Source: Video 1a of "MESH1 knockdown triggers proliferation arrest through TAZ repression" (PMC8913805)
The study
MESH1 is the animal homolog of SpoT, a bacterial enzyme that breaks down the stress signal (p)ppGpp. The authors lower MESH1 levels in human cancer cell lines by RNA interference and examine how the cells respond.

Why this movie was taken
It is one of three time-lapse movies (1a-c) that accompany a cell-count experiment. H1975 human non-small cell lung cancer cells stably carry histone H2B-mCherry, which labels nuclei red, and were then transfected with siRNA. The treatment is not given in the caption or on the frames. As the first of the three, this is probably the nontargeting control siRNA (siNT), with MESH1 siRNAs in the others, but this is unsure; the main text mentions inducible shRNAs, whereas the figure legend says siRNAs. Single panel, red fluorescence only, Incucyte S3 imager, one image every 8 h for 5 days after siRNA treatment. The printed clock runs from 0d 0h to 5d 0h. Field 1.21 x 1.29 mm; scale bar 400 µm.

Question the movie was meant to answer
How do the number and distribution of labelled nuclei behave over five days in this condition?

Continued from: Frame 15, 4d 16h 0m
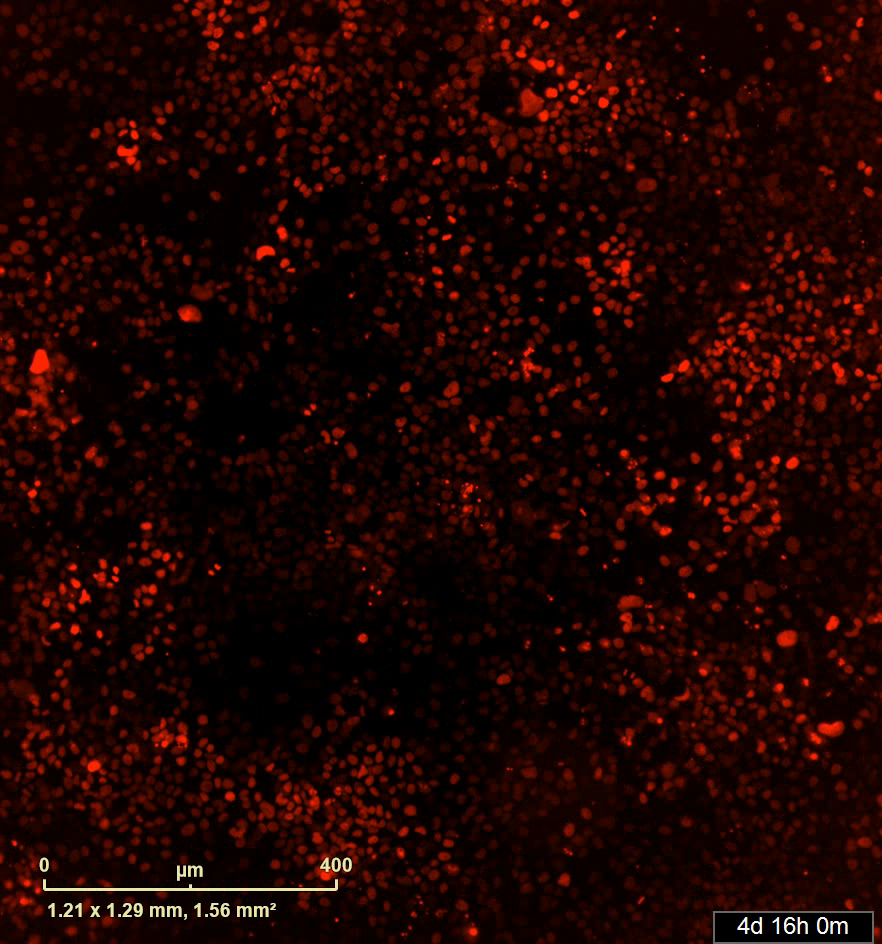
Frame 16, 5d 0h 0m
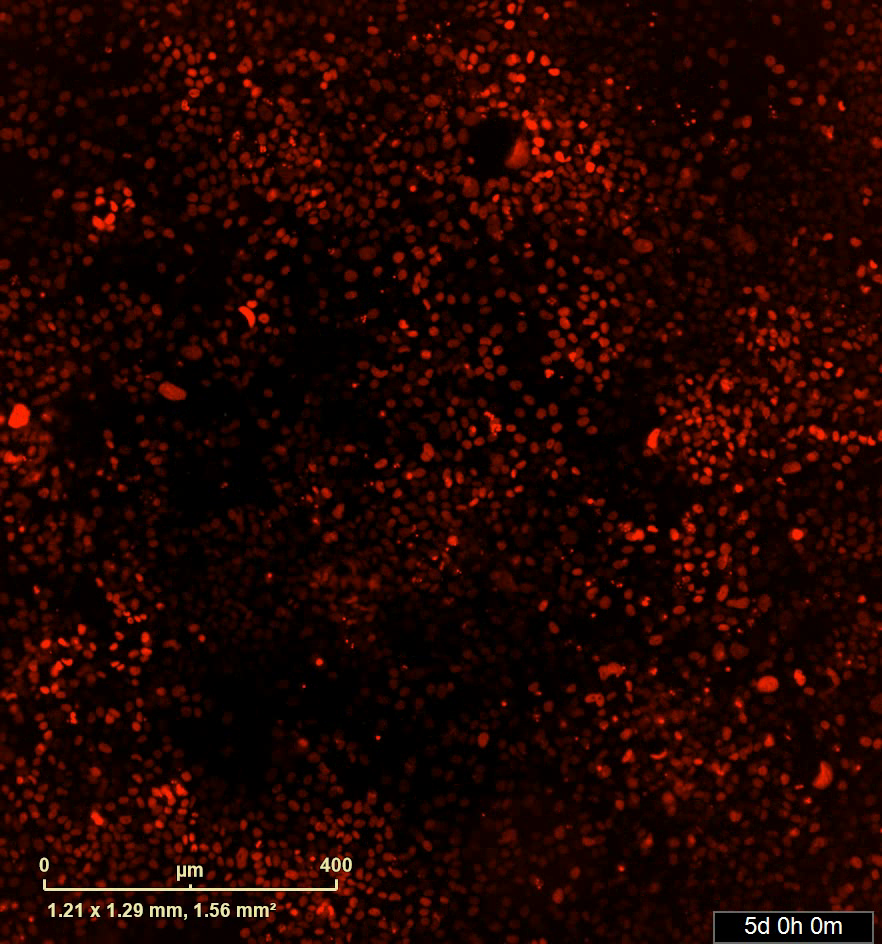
The cells end five days as a living, crowded sheet that is still rearranging. The view moves by roughly 90 µm, but over shared ground separable nuclei rise by only 1-2% and nuclear area by about 3%, so net growth looks slow, although overlap in the packed sheet hides some gain. The cluster between the top giant and the right island loosens into separate ovals, while nuclei at the island's edge line up in a file, perhaps along a fold or crowded border. The upper-left ring opens again.

The void beside the top giant enlarges from about 45 to 55 µm across, and that cell's nucleus is a wedge against its edge, as at 4d 8h, which fits pressure from a vacuole or fluid dome but does not show it. The upper left crescent thins. The giant below it, first a crescent at 3d 8h, is now a smooth, elongated oval, and the left-margin giant is a rounded oval again, so such distortion can last more than a day and still reverse without division or death.

The two bright neighbours at the island's edge overlap again. The central giant's fragments have scattered into specks but are not cleared.

Broad growth with only scattered death fits a nontargeting control, but nuclei alone cannot identify the siRNA.

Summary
H1975 cells divide while attached, and their daughters stay close, spread and crawl, so scattered founders become islands and then a sheet. H2B-mCherry marks each cell's chromatin, so nuclear number reports division minus death. Roughly 250-300 nuclei lie sparsely at 0d 0h. Growth is measurable by 16 h, broad by 1d 8h and clear by 2d 0h, and from 16 h to 4d 0h nuclei double about every 30-35 h. By 3d 0h islands have merged into a crowded, still uneven sheet. Bar-like mitotic chromatin, including probable anaphases, supports continued division. Over the last day net gain is small and the packed sheet mainly rearranges: islands tighten, open and loosen.

Fragmented chromatin shows scattered death throughout, without a population-wide wave. Several giant nuclei stay undivided while neighbours multiply. The central one becomes notched at 3d 0h and is replaced by fragments at 4d 8h, so it probably died, while others bend and survive.

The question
In this condition detected nuclei increase at least eightfold, from about 250-300 to 2,000-2,500, and go from scattered cells to a dense, patchy sheet. The same ground followed through all frames shows the same rise, so view shifts do not cause it. Between 4d 0h and 5d 0h separable nuclei rise by only about a tenth and nuclear area by about a fifth, against roughly 45% and 35% the day before. Growth therefore probably slows as space runs out, but overlap also hides nuclei, so the extent is uncertain. The companion movies start from similar densities but reach only about 3.3-fold (1b, nearly flat after two to three days) and under 2-fold (1c, falling after three days). MESH1 knockdown represses proliferation-related genes in another human cancer line [PMC8298397], so the strongest growth here supports a nontargeting control. The siRNAs remain unlabelled, so this is inference, not identification.

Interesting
1. Giant nuclei persist undivided for days and meet different fates. They may be polyploid, arrested cells; some large nuclei exist at 0d 0h, so the siRNA need not have caused them. Confidence: high for persistence, moderate for arrest. Test with frequent lineage imaging, DNA content, EdU and senescence markers.

2. Giant nuclei bend and recover. One left giant becomes a crescent at 3d 8h and is a smooth oval again by 5d 0h, while another turns crescent by 4d 8h; the top giant is a wedge beside a void that narrows slightly, then reaches about 55 µm. A vacuole, fluid dome or local cell loss could cause this. Confidence: high for recovery, low for cause. Test with phase contrast, membrane dye and confocal sections.

3. Nuclei of similar H2B signal cluster, and the similarity spreads: neighbours 40-80 µm apart are uncorrelated at 0d 0h but weakly alike (correlation about 0.1) at 4d 8h and 5d 0h. Growing clones that inherit expression level would do this, and dark gaps may hold weakly labelled cells. Confidence: moderate, since piling up also matters. Test with DNA counterstain and sorted clones.

